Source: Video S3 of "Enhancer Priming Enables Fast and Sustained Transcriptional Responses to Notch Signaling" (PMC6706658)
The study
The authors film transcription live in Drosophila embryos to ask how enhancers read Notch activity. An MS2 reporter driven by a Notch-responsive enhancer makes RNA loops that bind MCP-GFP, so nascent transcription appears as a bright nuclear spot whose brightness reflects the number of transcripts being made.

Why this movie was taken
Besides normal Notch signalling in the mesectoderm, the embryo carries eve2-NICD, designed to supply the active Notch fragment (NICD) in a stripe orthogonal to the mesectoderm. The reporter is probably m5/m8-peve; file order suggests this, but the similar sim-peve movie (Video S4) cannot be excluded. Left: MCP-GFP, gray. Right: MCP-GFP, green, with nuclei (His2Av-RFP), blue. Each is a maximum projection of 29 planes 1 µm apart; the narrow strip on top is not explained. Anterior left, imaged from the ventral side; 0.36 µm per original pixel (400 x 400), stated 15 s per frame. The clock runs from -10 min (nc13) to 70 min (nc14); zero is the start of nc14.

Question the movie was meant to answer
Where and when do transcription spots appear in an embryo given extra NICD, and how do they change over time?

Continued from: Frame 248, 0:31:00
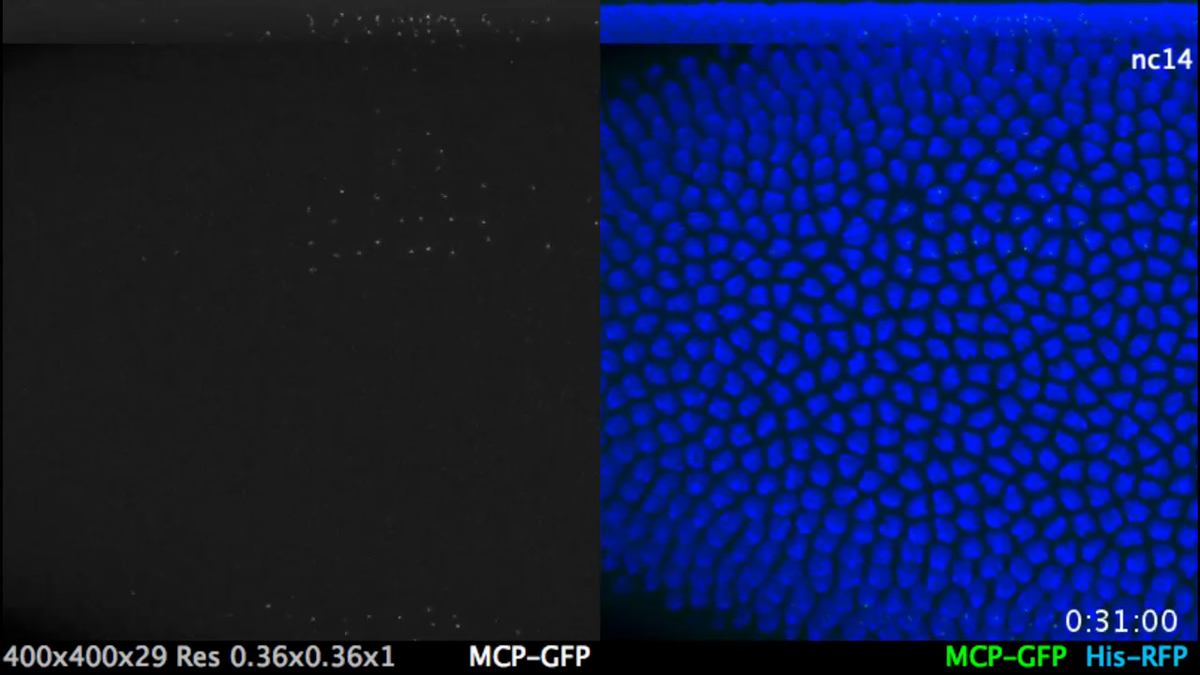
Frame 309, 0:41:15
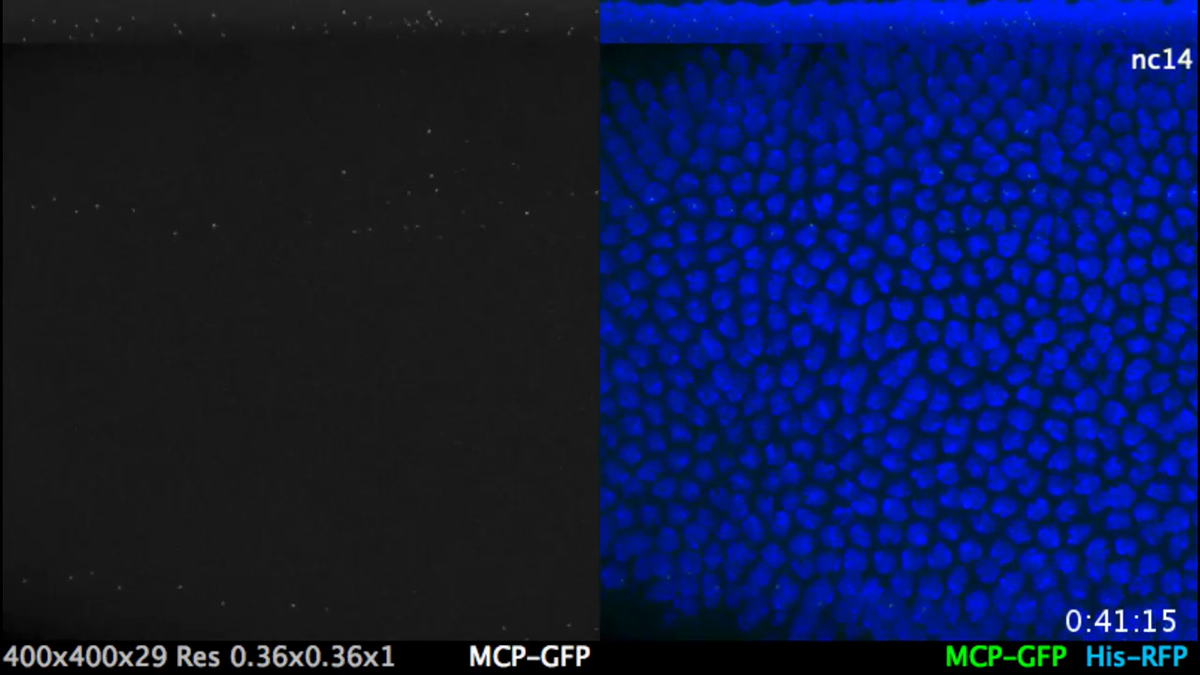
The embryo is now running its normal mesectodermal Notch program outside the presumed NICD stripe, while the stripe itself weakens. From about 33 to 36 min, nuclei anterior to the cluster began firing in a sparse line on the better-viewed flank, and by 41:15 a matching anterior line marks the opposite mesoderm border. Endogenous Delta signalling probably reaches its effective level here later than the NICD supplied by eve2, which gave the cluster its head start.

The better-viewed cluster fell from about 22 spots to about 10, and its summed signal to roughly a third, mostly after 37 min. The anterior spots kept their brightness, so a general loss of MCP-GFP is unlikely. Falling NICD supply or changing positional factors could explain this; the spots' depth in the side-on strip barely changed, so deepening of the nuclei is probably minor.

The ventral nuclei stay silent, still consistent with Snail repression. They have become more lobed, blurred and unevenly spaced, suggesting that they now lie at different depths and cells may be starting pre-gastrulation shape changes. Yet the two active borders remain about 83-90 µm apart, so the mesoderm has not detectably narrowed. Both borders shifted toward the better-viewed flank, suggesting collective flow or slight rolling of the embryo.

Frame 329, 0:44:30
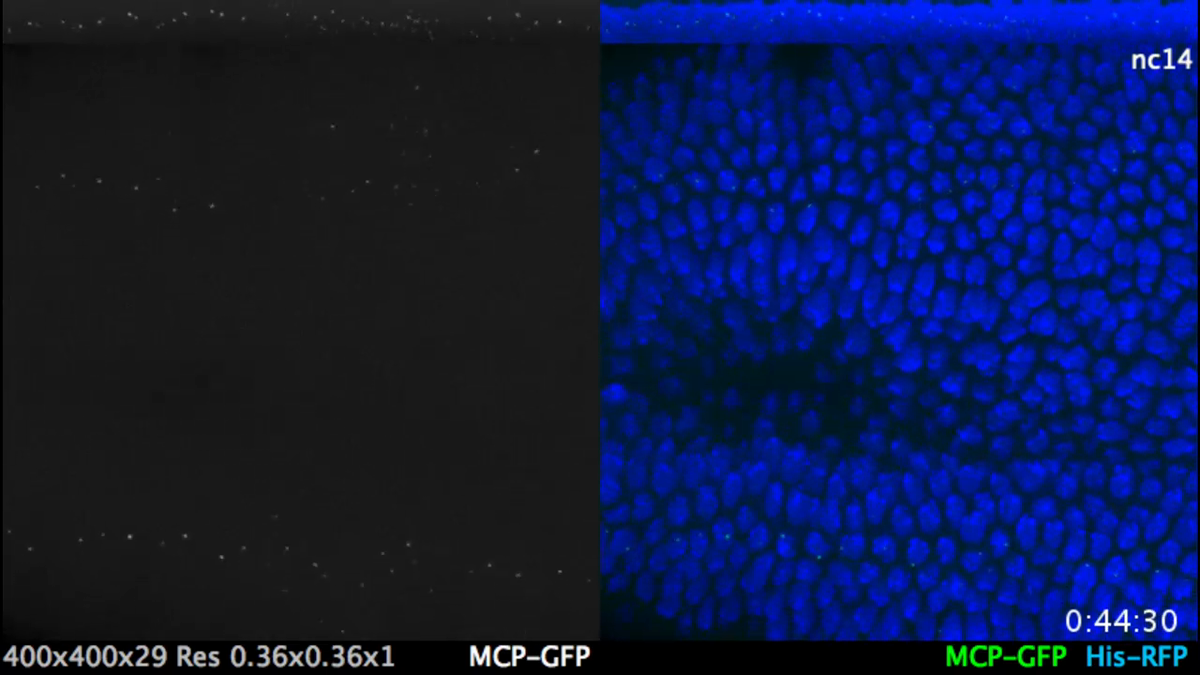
The embryo has begun gastrulating: mesoderm cells are folding inward as the ventral furrow. Ventral nuclei dimmed from about 42:15, and by 44:30 most had left the surface along a trough roughly 30 µm wide, deepest anteriorly and only starting to extend posteriorly. In other embryos, Twist and Snail drive apical myosin constriction, which shrinks cell apices and pushes cytoplasm and nuclei basally; that is probably happening here. Flanking nuclei became stretched toward the trough, consistent with pulling on their cells. A small notch has also opened at the edge of the better-viewed flank, probably the first sign of the cephalic furrow.

The trough lies about midway between the two reporter rows, strongly supporting the view that the silent nuclei are mesoderm. The rows have come only about 6 µm closer, so mesectoderm cells remain on the surface and the early fold is absorbed mainly by the cells between them.

The opposite mesectodermal row now fires more continuously, farther posteriorly and more brightly, though drift toward the better-viewed flank also brings it into view. The presumed NICD cluster keeps shrinking on the better-viewed flank, so endogenous Notch output increasingly dominates the pattern.

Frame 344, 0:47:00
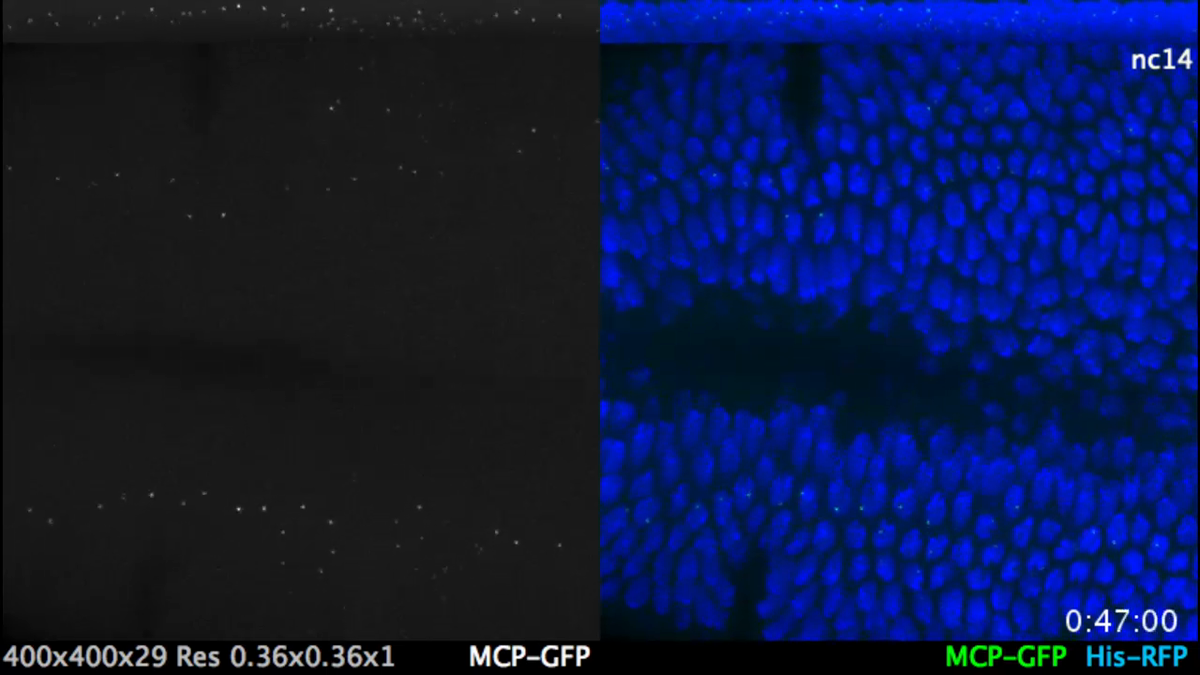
The embryo is pulling its mesoderm inward along a continuous ventral furrow, which draws the mesectoderm together, and mesectoderm nuclei are now transcribing more strongly. Nuclei left in the anterior trough disappeared within about two minutes, and the clearing spread posteriorly, where a few dim nuclei are still sinking. Flanking nuclei are stretched toward the furrow. The two reporter rows have come roughly 8 µm closer, faster than before, probably because invaginating cells drag neighbouring cells ventrally.

Summed reporter output rose by about 40% in these two and a half minutes, mainly because spots in the same nuclei brightened, most clearly in the opposite row. Other work found that output of this enhancer roughly doubles as mesoderm invagination starts, also when NICD is supplied directly, and without a link to nuclear depth (PMC9183233). Tissue movement probably acts on transcription in the nucleus here too, although a changing view may add to the signal.

A second fold is deepening: matching transverse clefts now lie on both flanks, anterior to the presumed NICD cluster, and are probably the cephalic furrow. In other embryos this forms at the first eve stripe; the cluster lies some 50 µm posterior to it, supporting its identity as the eve2 domain. Its dorsal spots remain few and mostly dim, but their number is no longer falling.

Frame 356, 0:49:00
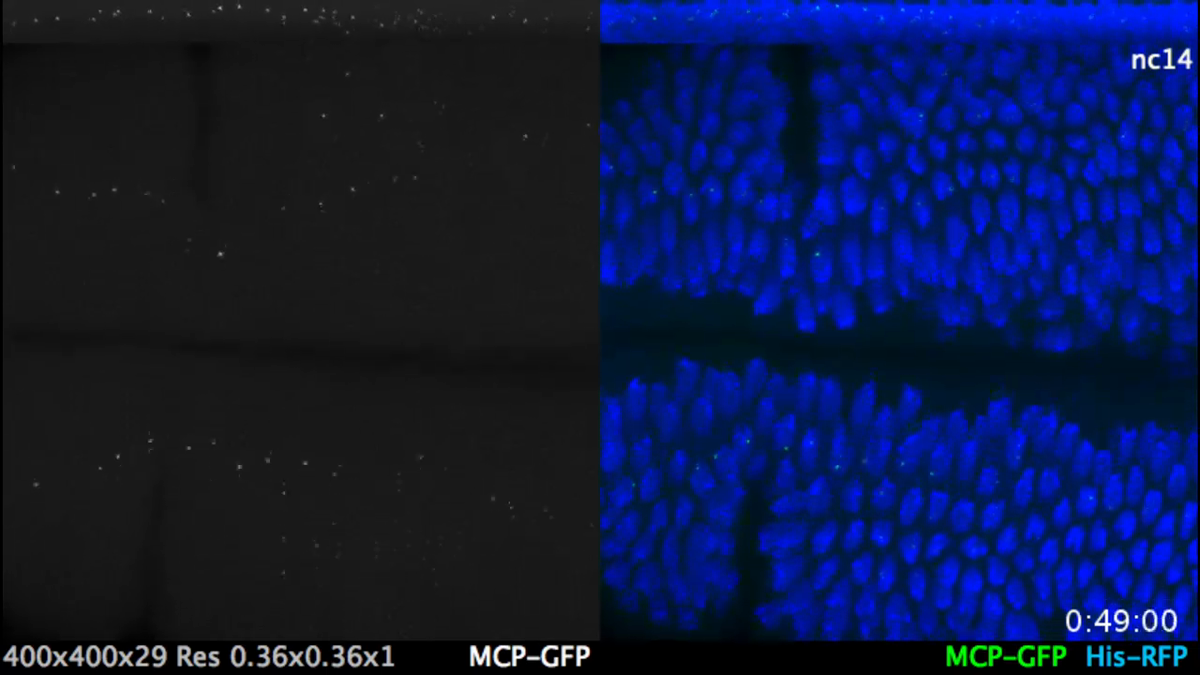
The embryo is internalising the mesoderm faster and starting to close the ventral furrow. The last dim nuclei in the posterior trough have mostly sunk, and flanking cells have advanced over it, narrowing the gap to roughly 10-20 µm in much of the field. The mesectodermal rows moved some 10-25 µm closer in two minutes, most strongly just posterior to the cephalic furrow, where both bow toward the midline. The invaginating mesoderm is probably pulling the ectoderm along, with its resistance varying along the axis.

The cephalic furrow clefts deepened and extended ventrally on both flanks, the opposite one reaching the reporter row. Mesectoderm nuclei there still fire, and total output has levelled off at about twice its value before the furrow formed, so folding has not shut off transcription.

On the opposite flank, more faint spots now appear dorsal to the row at the cluster's axial level. Ventral flow probably brought them into view, so the extra activity in the presumed NICD domain is weak but persists.

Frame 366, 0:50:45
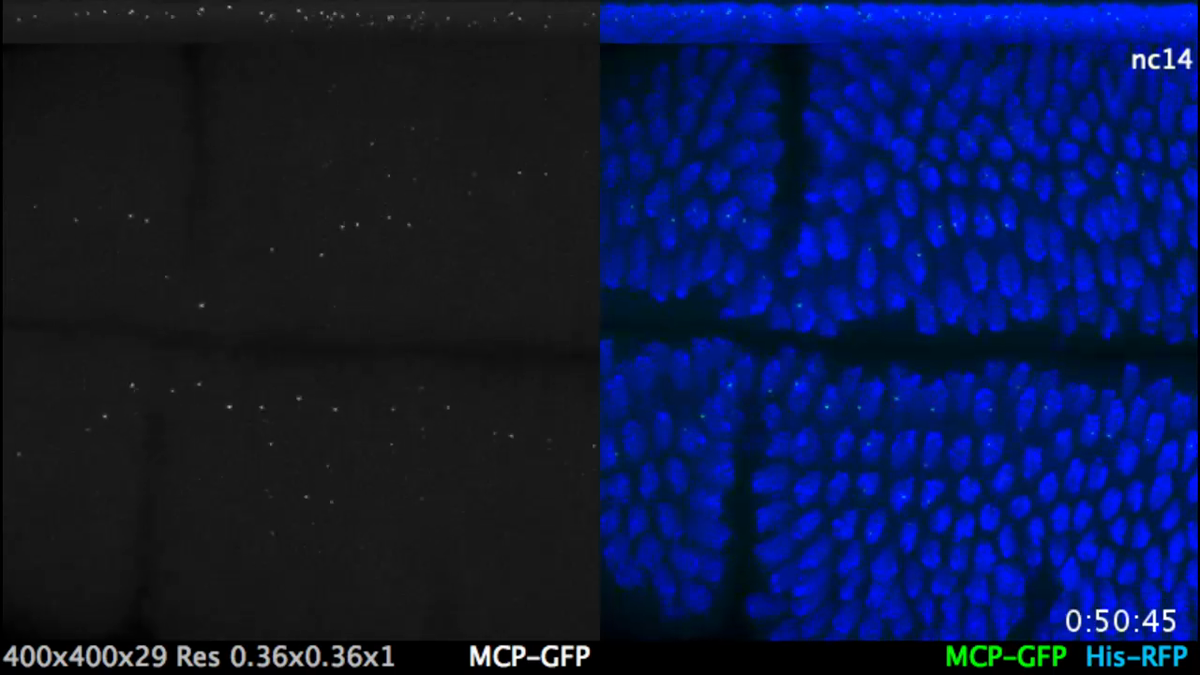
The embryo is completing mesoderm internalisation, and the mesectoderm is being drawn to the lips of the ventral furrow. The two reporter rows closed by a further 16-27 µm in under two minutes, faster than before, and they are only about 20 µm apart just posterior to the cephalic furrow. On the opposite flank, only one or two nuclei now separate much of the row from the furrow edge. Nearly all the silent ventral nuclei have gone inside, strengthening their identification as mesoderm.

The posterior furrow has caught up: its last dim nuclei sank, and its gap narrowed from roughly 17 to 9 µm. Flanking nuclei remain elongated toward the midline but sit in more orderly files, probably because the ectoderm is being pulled ventrally as a sheet. The cephalic furrow has also lengthened ventrally, partly carried by that flow.

Transcription stays near its gastrulation peak in both rows through this rapid movement. Weak spots persist dorsal to them in the presumed NICD domain, about seven on each flank, so extra activity outlasts the stripe's peak.

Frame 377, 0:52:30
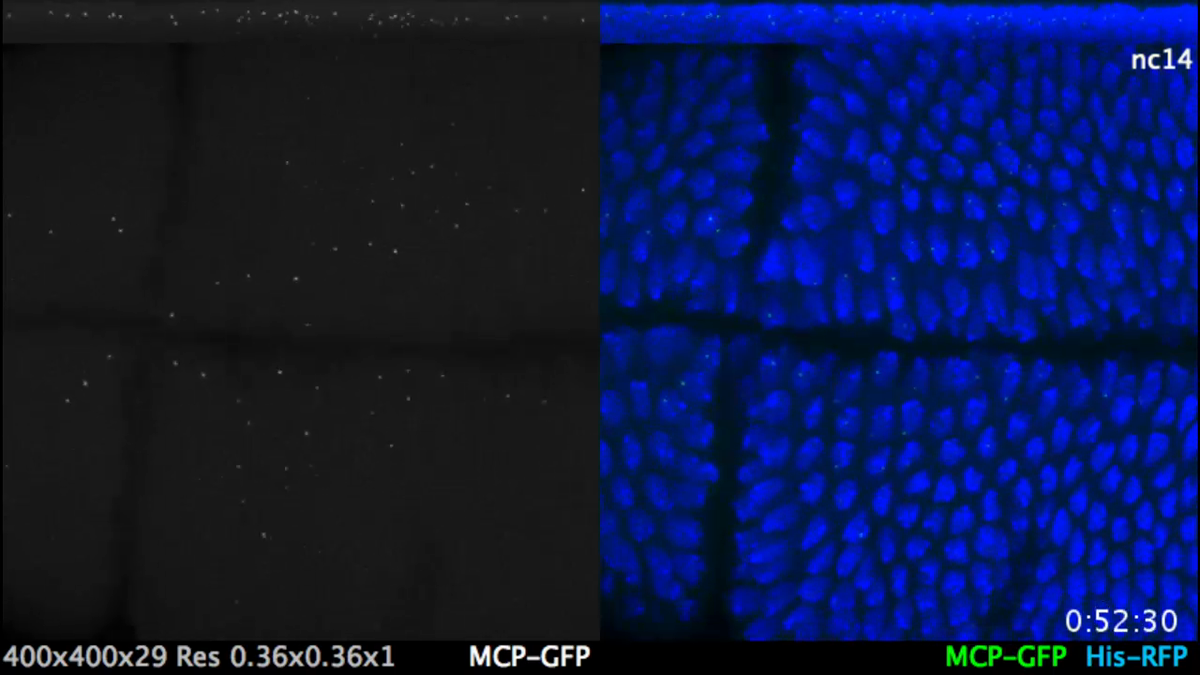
The embryo is sealing the ventral furrow, bringing the two mesectodermal rows close to meeting at the midline. The rows closed by roughly another 10-15 µm, slower than before, leaving them only about 11-14 µm apart next to the cephalic furrow and about 30-45 µm apart farther posteriorly. The slowing probably reflects that most of the mesoderm is already inside. Posteriorly, the remaining gap narrowed to about 5-9 µm.

The tissue is also moving along the body axis. The cephalic furrow and nearby spots shifted anteriorly by about 4-6 µm, but spots far posterior moved at most about 1 µm, so the ectoderm between them stretched by several percent. This may be the start of germband extension, driven in other embryos by cell intercalation, though pulling by the deepening cephalic furrow could contribute. Its clefts now almost reach the ventral furrow. A shallow groove crosses the opposite flank farther posteriorly, perhaps a minor buckle of the sheet.

Mesectoderm nuclei still fire, but total output has begun to fall, most clearly in the opposite row. Dim dorsal spots persist in the presumed NICD domain on both flanks; flicker and ventral flow prevent calling small changes in their number renewed activation.

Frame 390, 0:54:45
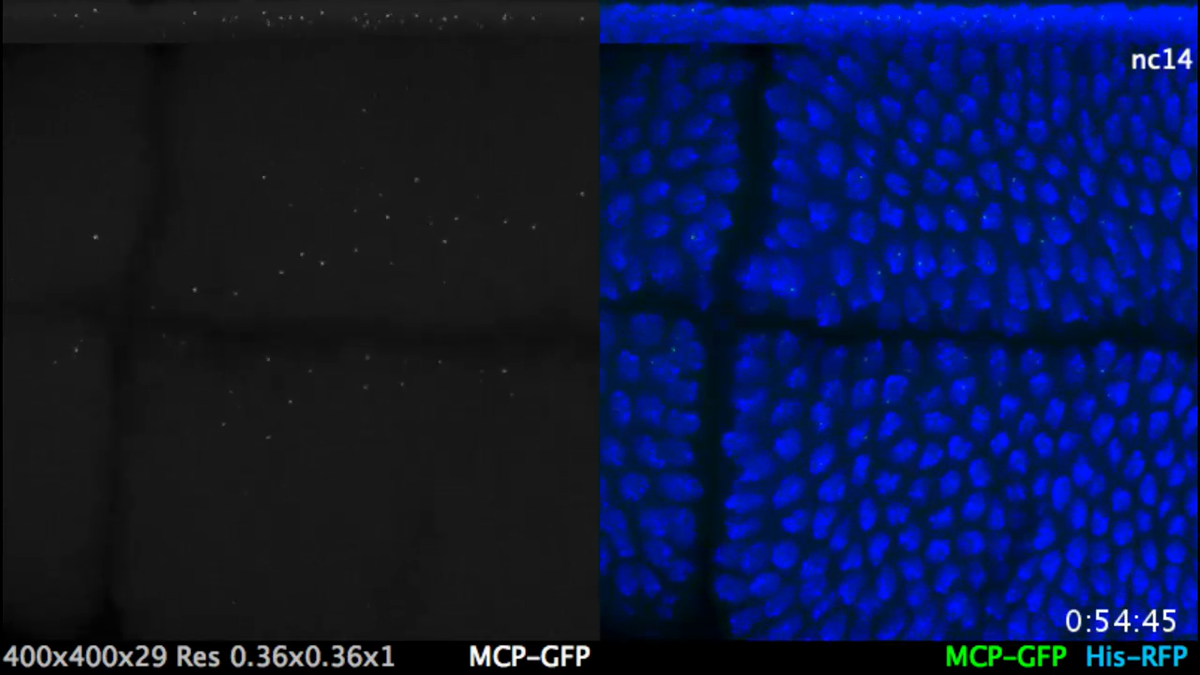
The embryo has nearly finished closing the ventral furrow, and axial movement is becoming as prominent as closure. The furrow gap is still about 4-6 µm wide, and the mesectodermal rows closed only about 5-10 µm further, as expected with most mesoderm already inside. The cephalic furrow clefts have now reached the ventral furrow on both flanks. Just posterior to them, nuclei stay stretched toward the cleft, and some near the junction dimmed, so these cells are probably being drawn into the fold.

The cephalic furrow moved another 4-6 µm anteriorly, while a spot far posterior hardly moved. This continued stretch supports early germband extension, though the folding cephalic furrow could still be pulling.

Reporter output is past its gastrulation peak: the summed signal fell by about a third in two minutes, mainly because spots on the opposite flank became fewer and dimmer, while the row on the better-viewed flank held better. In the presumed NICD domain on the opposite flank, dorsal spots dropped from about ten to four, with one of the most dorsal still flickering at 54:30. Several dorsal spots persist on the better-viewed flank, so extra activity is declining but not gone.

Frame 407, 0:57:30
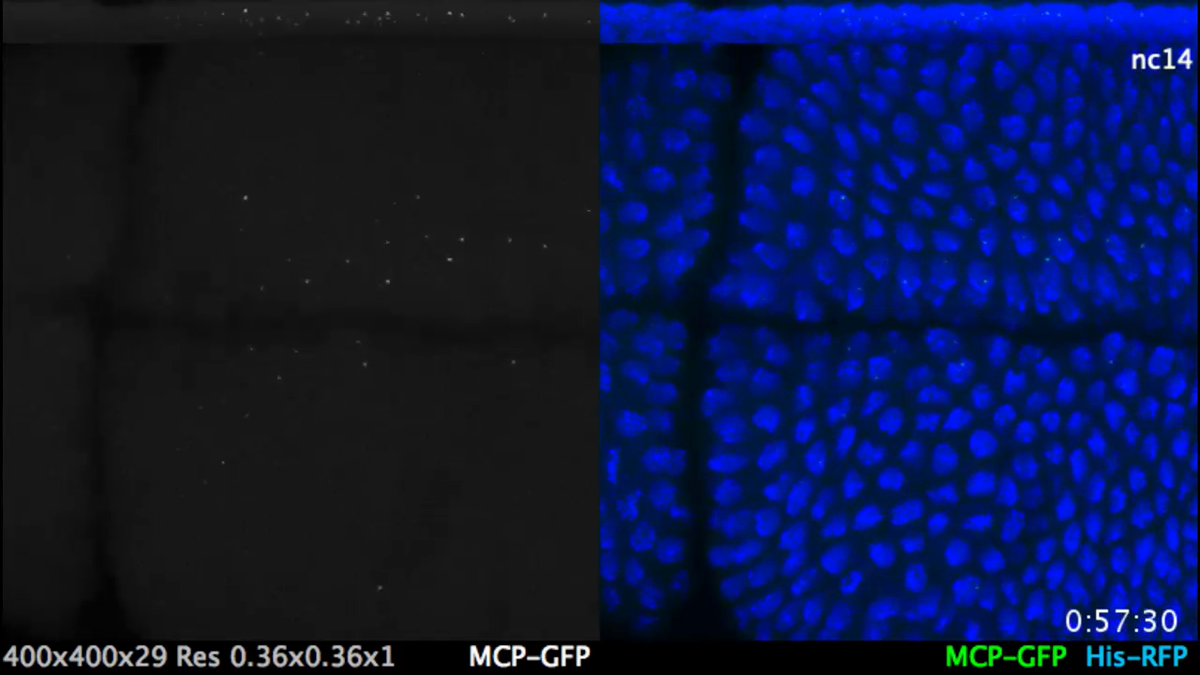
The ectoderm is now clearly lengthening along the body axis while moving toward the ventral midline, as expected early in germband extension. Persistently firing nuclei near the cephalic furrow moved about 4-6 µm anteriorly, mid-field ones hardly moved axially, and posterior ones moved 2-3 µm posteriorly. This gradient is stretch of roughly 10%, not drift of the whole embryo. On the better-viewed flank, nuclei also moved 4-5 µm ventrally, suggesting convergence, probably helped by cell intercalation; exchanges of neighbours are not resolved. The ventral furrow remains a narrow gap.

Several mesectoderm and nearby nuclei kept firing as they moved, but spots are fewer overall. Anterior to the cephalic furrow the bright spots have faded, from weaker transcription or movement of those cells in depth.

In the presumed NICD domain on the opposite flank, a couple of dorsal spots near the row come and go, and one appeared farther dorsally at about 56:30 and brightened. Intermittent, declining output fits this better than a clean shutdown.

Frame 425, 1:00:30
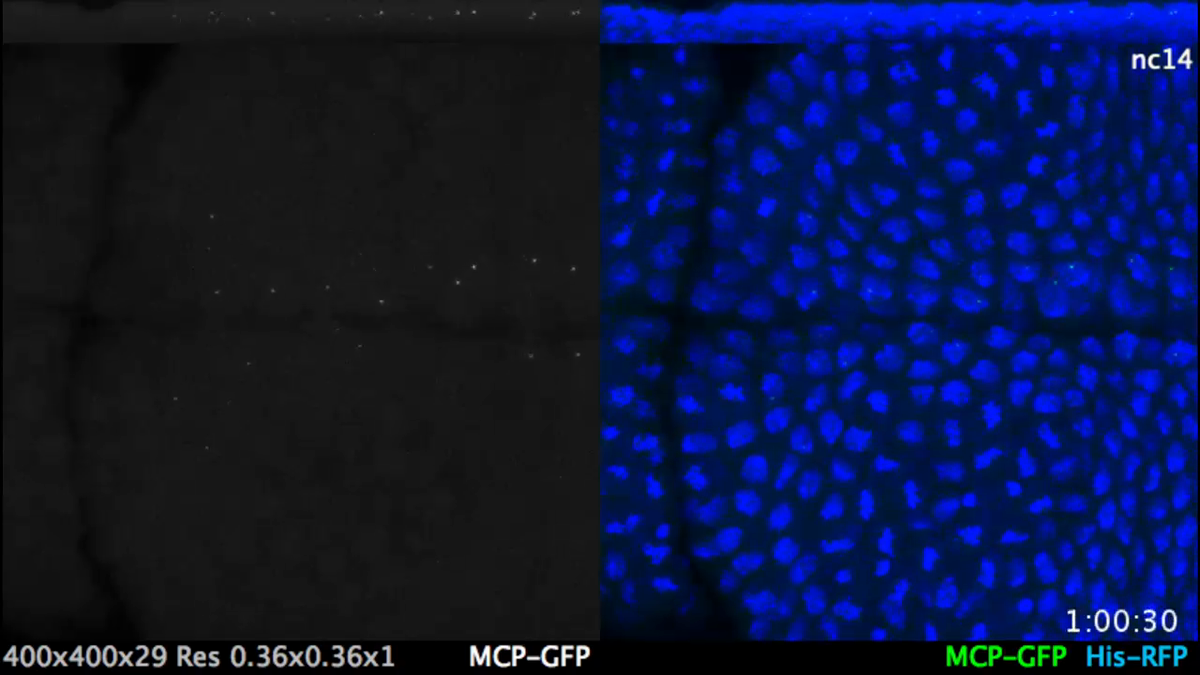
The ectoderm is extending faster, and many of its cells are now probably entering mitosis 14. Persistently firing nuclei near the cephalic furrow moved about 8 µm anteriorly and posterior ones about 6-7 µm posteriorly, a stretch of roughly 20%, while those on the better-viewed flank moved about 4-7 µm ventrally. This supports convergent extension. The cephalic furrow also narrowed and moved anteriorly.

From about 59:00, nuclei anterior to that furrow, then many on the opposite flank, became small, jagged or bar-like, as chromosomes do when they condense. Nuclei beside the ventral furrow mostly stayed large and rounded. Unlike the nearly synchronous nc13 division, this patchiness fits mitotic domains, which in other work are timed by local Cdc25/String expression in separate cells. No chromatid separation is clear yet.

Reporter spots are fewer and now mostly mark nuclei near the midline. A far-dorsal spot vanished by about 59:00 and other presumed NICD-domain spots dimmed; mitotic silencing could add to declining enhancer activity there.

